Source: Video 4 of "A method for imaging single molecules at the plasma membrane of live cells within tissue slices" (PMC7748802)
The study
The authors cut fresh slices of mouse and zebrafish heart, label M2 muscarinic acetylcholine receptors with a fluorescent ligand, and image and track single receptors in the plasma membrane of the live tissue by TIRF microscopy, which lights only about the first 100 nm above the coverslip.

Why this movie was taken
It shows the method applied to a live adult zebrafish heart slice, pressed against a coverslip and imaged at 23°C. The label is Cy3B-telenzepine, a tight-binding M2 ligand; spots are labelled molecules. Single panel in false colour; the colour scale is not explained, but apparently runs from dark blue (low) to red (high). A clock in seconds starts at 0 s; playback is at 0.5× real time. Scale bars 5 µm. A still image is inserted at the end: it is not a time point but a map of the standard deviation (SD) of each pixel's intensity over time, used to map cell borders. The caption says bright sharp spots in it are Cy3B molecules on the coverslip.

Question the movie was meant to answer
How do individual M2 receptors behave at the surface of cells in a live zebrafish heart slice?

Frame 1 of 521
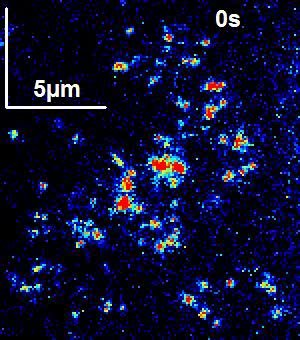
The M2 muscarinic receptor is the heart's receiver for vagal acetylcholine. From other work, this seven-helix membrane protein activates Gi/o proteins when it binds transmitter; their βγ subunits open GIRK potassium channels and slow pacemaking, while the α subunit restrains cAMP production. Receptors must meet G proteins by diffusing in the membrane, so their mobility and grouping bear on how signalling works. Here telenzepine, an antagonist, occupies the receptors, so the movie probes how labelled, presumably inactive receptors move, pair or stay put in the membrane of intact heart tissue.

At 0 s, several dozen labelled spots are scattered over the tissue surface, many isolated and near the size expected for single fluorophores. They are unevenly distributed: central patches are much brighter and broader than the lone spots, so they probably hold several unresolved receptors, though trapped ligand or autofluorescent material could look similar. The nearly empty stretches may lack receptors, or the membrane there may curve out of the thin TIRF layer. Cell borders and cell types cannot be identified yet; the slice could present myocytes or other cells. One frame also cannot separate mobile receptors from immobile ones, or from Cy3B stuck to the glass; persistence and movement will be the test.

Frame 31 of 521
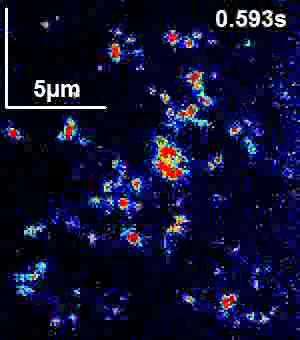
Many labelled M2 receptors are moving laterally in the membrane, and quickly: in about 0.6 s most of the small spots have rearranged, while a few hold their place. In the group above the central patch, separate spots form a new arrangement roughly every 0.1 s. Thermal diffusion in a fluid bilayer is the likely cause, since at 0.1–1 µm²/s, typical of GPCRs in other cells, a receptor covers about 0.2–0.6 µm in 0.1 s. Drift of the whole slice cannot explain it, because the compact bright spot below and left of the central patch stays put while its neighbours rearrange. Another isolated spot at the left edge barely moves; both could be anchored receptors or Cy3B on glass.

The central patch seems to mix both behaviours. Its outline keeps changing, as expected of crowded, mobile receptors, but its brightest core stays at one site to within about 0.25 µm, so an immobile molecule or small fixed aggregate probably lies among them.

Occupied areas and gaps broadly persist, so receptors probably move within limited areas of membrane contact or confinement.

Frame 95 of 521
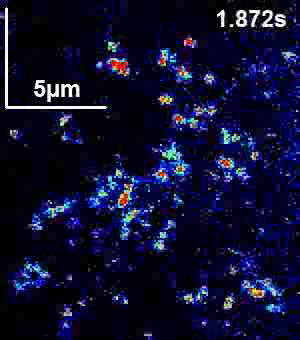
The M2 receptors continue to mix by rapid lateral diffusion without any net redistribution, and the central patch behaves as a changing crowd around a recurrent bright core. It is compact and bright at about 0.6, 1.0 and 1.45 s, looser at about 0.8 and 1.2 s, and by 1.87 s mainly three weaker spots roughly 1 µm apart. The core dims near 0.7 and 1.1 s but comes back to the same site each time, to within about 0.2 µm, and is gone after about 1.7 s. A blinking, immobile molecule that then bleached or left would explain this, while the shifting spots around it are receptors that meet and separate. Bobbing of the membrane in the thin TIRF layer could also change the brightness, but not so readily the spacing. Overlap alone does not show dimerisation.

The lower-left group rearranges while staying within the same area of roughly 1.5 µm, so confinement, or a small patch of membrane contact, still fits.

The isolated left-edge spot holds its position, then is much dimmer at 1.87 s. Blinking or bleaching of one immobile Cy3B would explain this; recovery or permanent loss should distinguish them.

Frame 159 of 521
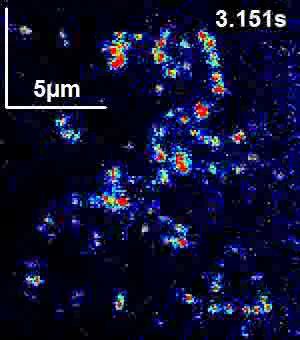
The M2 receptors keep exchanging neighbours by diffusion, and their crowds prove reversible. The central patch, dispersed at 1.87 s, regathers into a bright group about 1 µm across at 2.93 s and is split again by 3.15 s. Another crowd, near the upper left, breaks into separate spots at about 2.5 s, then reforms. Recurrence at the same places suggests that the local membrane, through confinement or close contact with the glass, favours encounters.

By 2.93 s, receptors also line up in a gently curved chain some 3 µm long in the upper tissue, persisting with altered spacing at 3.15 s. They may be following a cell edge or membrane ridge, but chance alignment is possible; the SD map may help.

The left-edge spot brightens again by 2.09 s at the same position, so its dimming was blinking, not bleaching. It is undetectable from 2.93 s, leaving bleaching, another dark spell or ligand loss. The compact spot below and left of the central patch remains in place.

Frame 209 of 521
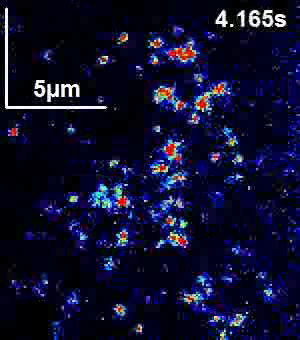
Rapid diffusion still remixes the M2 receptors, but a small immobile subset now stands out against it. The compact spot below and left of the central patch keeps its position throughout this second, and another, below the patch, returns to nearly the same site at every sampled time while its neighbours rearrange. These could be receptors tethered to cytoskeleton or scaffold, or Cy3B on the glass, which the SD map may separate. An isolated left-edge spot is back by 3.82 s and stays put through 4.17 s; if it is the earlier molecule, its disappearance was another dark spell.

The receptor chain has gone by 3.32 s, so I now favour passing alignment over a stable ridge. The upper-left crowd breaks up by 3.50 s and does not reform here, weakening my claim of a lasting favoured site there. Above the central patch, receptors gather at 3.32 and 3.82 s and separate between, again consistent with brief encounters rather than stable oligomers.

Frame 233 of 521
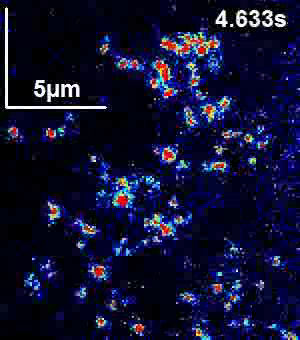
The M2 receptors in the upper tissue crowd together and separate on a sub-0.1 s timescale, which fits brief encounters between diffusing molecules rather than stable complexes. Two groups with a gap between them at 4.17 s intermix, and a very bright mass about 1 µm across at 4.48 s has given way to separate spots by 4.56 s. Diffusion near 1 µm²/s would carry a receptor about 0.6 µm in that time. More spots are visible here by 4.56 s, probably through lateral entry, though closer membrane contact within the TIRF layer could also reveal them.

Below them, one spot brightens by 4.40 s and then holds to within about 0.1 µm through 4.63 s, unlike its neighbours. It may be a receptor briefly trapped by cytoskeleton or scaffold, or Cy3B landing or unblinking on glass. The left-edge spot, the compact central one and one near the lower edge never shift, reinforcing the immobile subset.

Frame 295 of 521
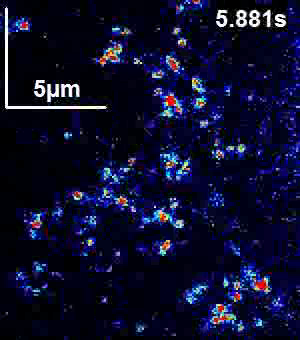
The M2 receptors redistribute locally: the dense crowd in the upper tissue disperses while receptors accumulate in the lower-right membrane. The upper mass breaks into several groups by 5.06 s and is sparse by 5.88 s, whereas the lower-right membrane goes from a few dim spots at 4.84 s to a busy group by about 5.3 s. Lateral diffusion into and out of each area probably does this, but membrane shifting in depth could also hide one area and reveal the other.

The central patch stays bright until 5.26 s, then scatters, and none of its spots keeps one position through 5.88 s, so mobile receptors make up what remains there.

The immobile molecules behave differently. The compact spot below and left of the patch holds its site throughout but dims after about 5.3 s, as it might if it holds several fluorophores and some bleach. Two lower-edge spots also hold position, flickering, until one is lost in a single step at about 5.5 s. The left-edge spot goes dark at about 4.74 s and stays dark, fitting bleaching, release or a longer dark spell. The site where a receptor seemed trapped at 4.40–4.63 s is empty from about 4.75 s, consistent with brief trapping or with bleaching of a molecule on glass.

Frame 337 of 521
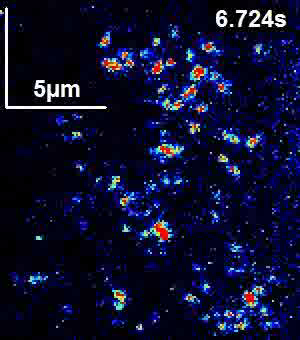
The M2 receptors repopulate the upper membrane and then disperse again, so the redistribution I described last time looks like a reversible fluctuation. Receptors there go from scattered at 5.88 s to crowded by 6.16–6.44 s, merge into a mass over 1 µm across by 6.33–6.44 s, and are separate spots again by 6.72 s. The lower-right group stays busy until 6.44 s, then thins to one bright spot among dim ones. Diffusion of about 1 µm in 0.3 s could largely do this, though membrane moving in depth may contribute.

Few receptors occupy the band between the upper and central groups at 6.30–6.58 s, but spots lie in it at 6.16 and 6.72 s. It may be a leaky barrier or poorer contact with the glass.

One lower-edge spot and the compact spot below and left of the central patch keep their sites throughout, so both remain immobile. The brightest spots in the central patch keep shifting, as mobile receptors should, while just below it other receptors draw together into a compact group by 6.58 s.

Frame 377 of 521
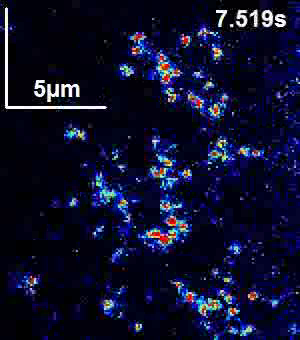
The M2 receptors still mix rapidly, but crowding recurs in the same small membrane areas, which favours confinement or local contact with the glass over stable complexes. The group just below the central patch loosens at 6.86–6.97 s, then gains receptors, regathers into a mass about 1 µm across by 7.38 s, and opens into an arc of spots by 7.52 s. The central patch itself almost vanishes by about 7.1 s and has refilled by 7.30 s; diffusion could cover that distance, though the membrane bobbing in depth might also hide and reveal it. An upper-left crowd also assembles at 7.13–7.25 s and scatters within about 0.13 s, so I may have dismissed a favoured area there too soon.

The gap below the upper group contains spots until 7.13 s but is nearly empty by 7.38–7.52 s, again fitting a leaky boundary or poor contact.

One lower-edge spot keeps its site while flickering, so this immobile molecule has neither bleached nor diffused. A new spot lights up abruptly left of the lower-right group at about 7.45 s and then stays put, as a molecule landing on glass or leaving a dark state would; whether such spots are tethered receptors or Cy3B on glass remains open.

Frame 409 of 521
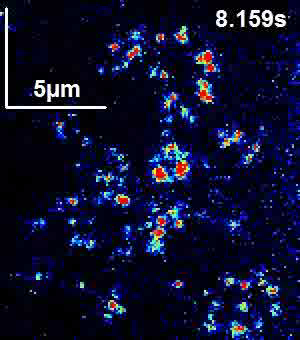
The M2 receptors continue to diffuse and exchange neighbours. In the upper tissue they form an oblique band through 7.85 s, but by 8.07 s they lie in a steeper row about 2 µm long that splits into two groups by 8.16 s. An arrangement that turns this quickly argues against one fixed ridge holding them. Spots bridge the gap below by 8.16 s, so any barrier there is leaky.

The two groups below change independently: the one below the central patch gathers, splits and regathers by 7.85 s, then thins, while receptors in the central patch itself crowd by 8.07 s and open into a ring. Lateral encounters explain this more easily than the whole membrane bobbing together, though local bobbing remains possible.

Several molecules stay put. Two spots left of the lower-right group, just under 1 µm apart, hold their sites until one vanishes in a single step at about 8.08 s. The lower-edge spot goes dark at about 7.97 s, with one faint flicker afterwards. A dark spell, bleaching or ligand release could have ended either signal. Tethered receptors and Cy3B on glass remain indistinguishable.

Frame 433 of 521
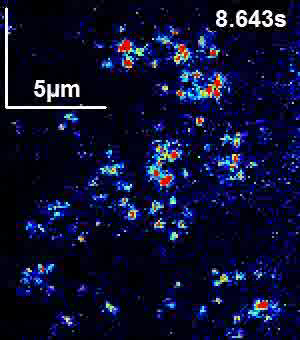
The M2 receptors keep colliding and separating, and the clearest encounter is now to the right of the central patch. Dim, spread-out spots there become a dense crowd just over 1 µm long at 8.49 s, split by 8.57 s and are scattered again by 8.64 s. Assembly and dispersal within about 0.2 s again favour chance meetings over lasting complexes, although brief closer contact with the glass could add brightness.

The upper receptors merge by 8.24 s, stretch into an oblique band by 8.49 s, then open into a loose ring. The gap below them is almost empty at 8.41 s but bridged by spots at 8.49 s, so any barrier there leaks.

The surviving one of the two fixed spots left of the lower-right group keeps its site throughout but dims after about 8.3 s. The lower-edge spot that went dark at about 7.97 s flickers back at its old site at 8.38 and 8.52–8.57 s, so that loss was only a dark spell and the molecule had not bleached.

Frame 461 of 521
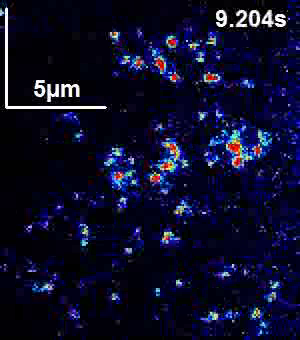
The M2 receptors keep diffusing, but one place holds a crowd longer than the very brief encounters I stressed last time. To the right of the central patch, scattered spots gather from about 8.92 s into a dense crowd that changes shape yet persists to 9.20 s. Receptors may be meeting repeatedly inside a confined or closely apposed patch of membrane; a stable complex would be less likely to keep changing its outline.

In the gap below the upper group, a bright spot can be followed from 8.83 to 9.11 s while its neighbours rearrange. It wanders some 0.6 µm in steps of about 0.2 µm, so if it is one receptor it is diffusing much like the others rather than trapped. The gap is nearly empty again by 9.20 s, so it is a leaky or intermittently visible region.

The upper receptors form an arc at 8.75 s, split, then spread out. Another crowd, below the central patch, gathers by 9.03 s and is down to a few spots by 9.20 s. The dim spot left of the lower-right group keeps its site to within about 0.1 µm throughout, so it is an immobile, flickering molecule.

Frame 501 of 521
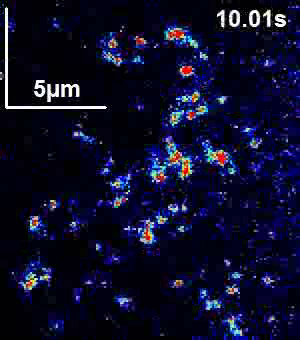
The M2 receptors spread into the gap below the upper group while still diffusing and exchanging neighbours. That gap is almost empty at 9.35 s, holds one clear spot at 9.47 s, and contains a loose group of about five by 10.01 s. Lateral entry from the receptor-rich areas on either side is likely, although that membrane may also have settled closer to the glass. Either way, it again looks leaky rather than closed.

The crowd right of the central patch has now lasted over a second. It compacts at 9.35 s, is two masses by 9.61 s, loosens at 9.75 s and regathers by 9.88 s. Such changing shape suggests repeated encounters within one favoured membrane area. The central patch rearranges similarly.

The immobile spot left of the lower-right group still keeps its site to within about 0.1 µm and brightens sharply from about 9.85 s, as a fixed, flickering fluorophore would. Spots remain numerous at 10 s, about 15% fewer than in the first second, so bleaching or ligand loss has depleted the visible labelled pool only modestly at most.

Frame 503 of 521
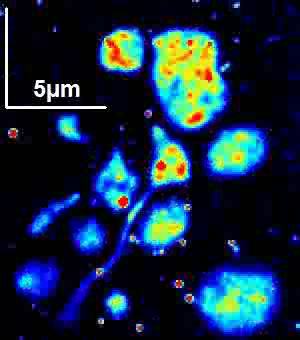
The M2 receptors have been wandering within separate islands of membrane, shown now by the SD map, which summarises the recording and is not a new moment. Fluctuation fills about a dozen sharply edged areas roughly 1–5 µm across, plus a thin strand about 8 µm long leading away from the central island. The borders probably mark cell edges or footprints on the glass, so the recurring crowds need no stable complexes: receptors kept meeting inside small areas. Unevenness within islands may reflect brief trapping or variable contact. The strand is possibly a slender cell process.

The gap below the upper group lies inside one continuous upper island, so my leaky barrier there was wrong; its emptying and filling were fluctuations within one area.

The isolated spot left of the lower-right group at 10.01 s matches a sharp off-island spot, so it was Cy3B on glass, not a tethered receptor. The bright spot inside the island left of the central one remains ambiguous.

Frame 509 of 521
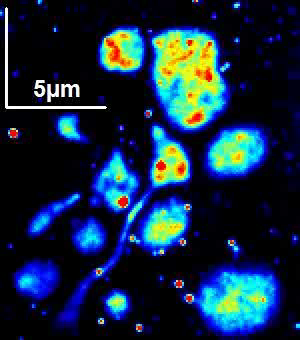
The M2 receptors do nothing new here: this is still the SD map, so the slightly crisper detail comes from video compression and not from the cells.

The map does help settle earlier doubts. The upper-left crowd has its own round island about 2 µm across, so its repeated gathering there reflects a separate patch of membrane, as I came to suspect. The lower-right and upper groups also lie in separate islands with no visible bridge, so their opposite changes were probably independent fluctuations, not receptors moving from one to the other, although the membrane may connect beyond the TIRF layer. In the central island, one of three peaks about 1 µm apart is nearly as sharp as the points on the glass and sits where the fixed bright core glowed until about 1.7 s, so it is probably an immobile or glass-bound molecule. The other two may be sites of brief trapping or closer contact.

The isolated left-edge spot, the two lower-edge spots and the pair left of the lower-right group all sit off any island as sharp points, so I now read them as blinking or bleaching Cy3B on glass, not anchored receptors.

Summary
M2 receptors relay vagal acetylcholine to Gi/o proteins, which they must meet in the plasma membrane. Here labelled, antagonist-occupied receptors diffused rapidly, rearranging in roughly 0.1 s or less from 0 s onward. They repeatedly crowded and separated. The upper receptors massed at 4.48 s and split by 4.56 s, thinned by 5.88 s, then crowded again at 6.16–6.44 s. A crowd right of the central patch lasted over a second from 8.92 s while changing shape.

The SD map shown after 10 s explains much of this: receptors wandered within about a dozen separate membrane islands, most roughly 1–5 µm across, so crowds recurred where area was limited. Chains and gaps I had read as ridges or barriers were passing arrangements within islands. Against this movement stood a small set of spots that held their sites to about 0.1 µm while blinking or vanishing in steps. Those at the left and lower edges and beside the lower-right group match sharp off-island points and were Cy3B on glass. Labelled spots were still numerous at 10 s, about 15% fewer than in the first second.

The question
At the surface of this live slice, most labelled M2 receptors move quickly and laterally, meet often, and show no obvious lasting clusters. They appear to stay within small membrane areas on this timescale. The movie answers this partly. Rearrangement at 0–0.6 s, dispersal at 4.48–4.56 s and regathering at 5.88–6.44 s (frames 1–31, 225–229, 295–323) show mobility, and the SD map (frames 503–509) shows the areas.

Spot displacements between successive images resemble simulated random walks of roughly 0.5–1 µm²/s. This is only a rough figure, because crowding and compression blur identities and it varies between islands and times; it is compatible with about 0.6 µm²/s reported for M2 in mouse heart slices (PMC3605596). I cannot firmly separate free from confined motion within an island. Overlap cannot establish dimers. Specific binding is not tested here, and the antagonist leaves agonist-driven behaviour unknown.

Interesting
1. The islands differ in size and signal: some are only about 1 µm wide, and the lower-left ones fluctuate weakly. They are probably contact footprints rather than whole cells, as rounded footprints were reported in mouse heart slices (PMC3605596). Weak signal could mean fewer receptors or poorer contact (moderate confidence in footprints, low on cause). A membrane dye, variable-depth TIRF and cell-type markers would test this.

2. A thin strand about 8 µm long leads from the central island, and labelled spots appear along it through the recording. It may be a slender process of a nerve, fibroblast or other cell carrying M2 receptors, or a membrane fold (low confidence). A companion movie of mouse ventricle maps thin strands beside receptor-rich patches and is captioned as parasympathetic innervation, so a nerve process is plausible but untested here. Neuronal and stromal markers, with receptor tracking along the strand, would distinguish them.

3. Fluctuation peaks inside islands may have different causes. The sharpest in the central island marks a bright core that held one site until about 1.7 s, and the one in the island to its left marks a spot that kept its site for all 10 s while dimming after about 5.3 s; both are probably immobile or glass-bound molecules (moderate confidence). The broader peaks could be receptor traps or closer contact (low confidence). Residence-time maps, actin disruption, and competition with unlabelled antagonist before labelling would help; glass-bound dye should survive competition.

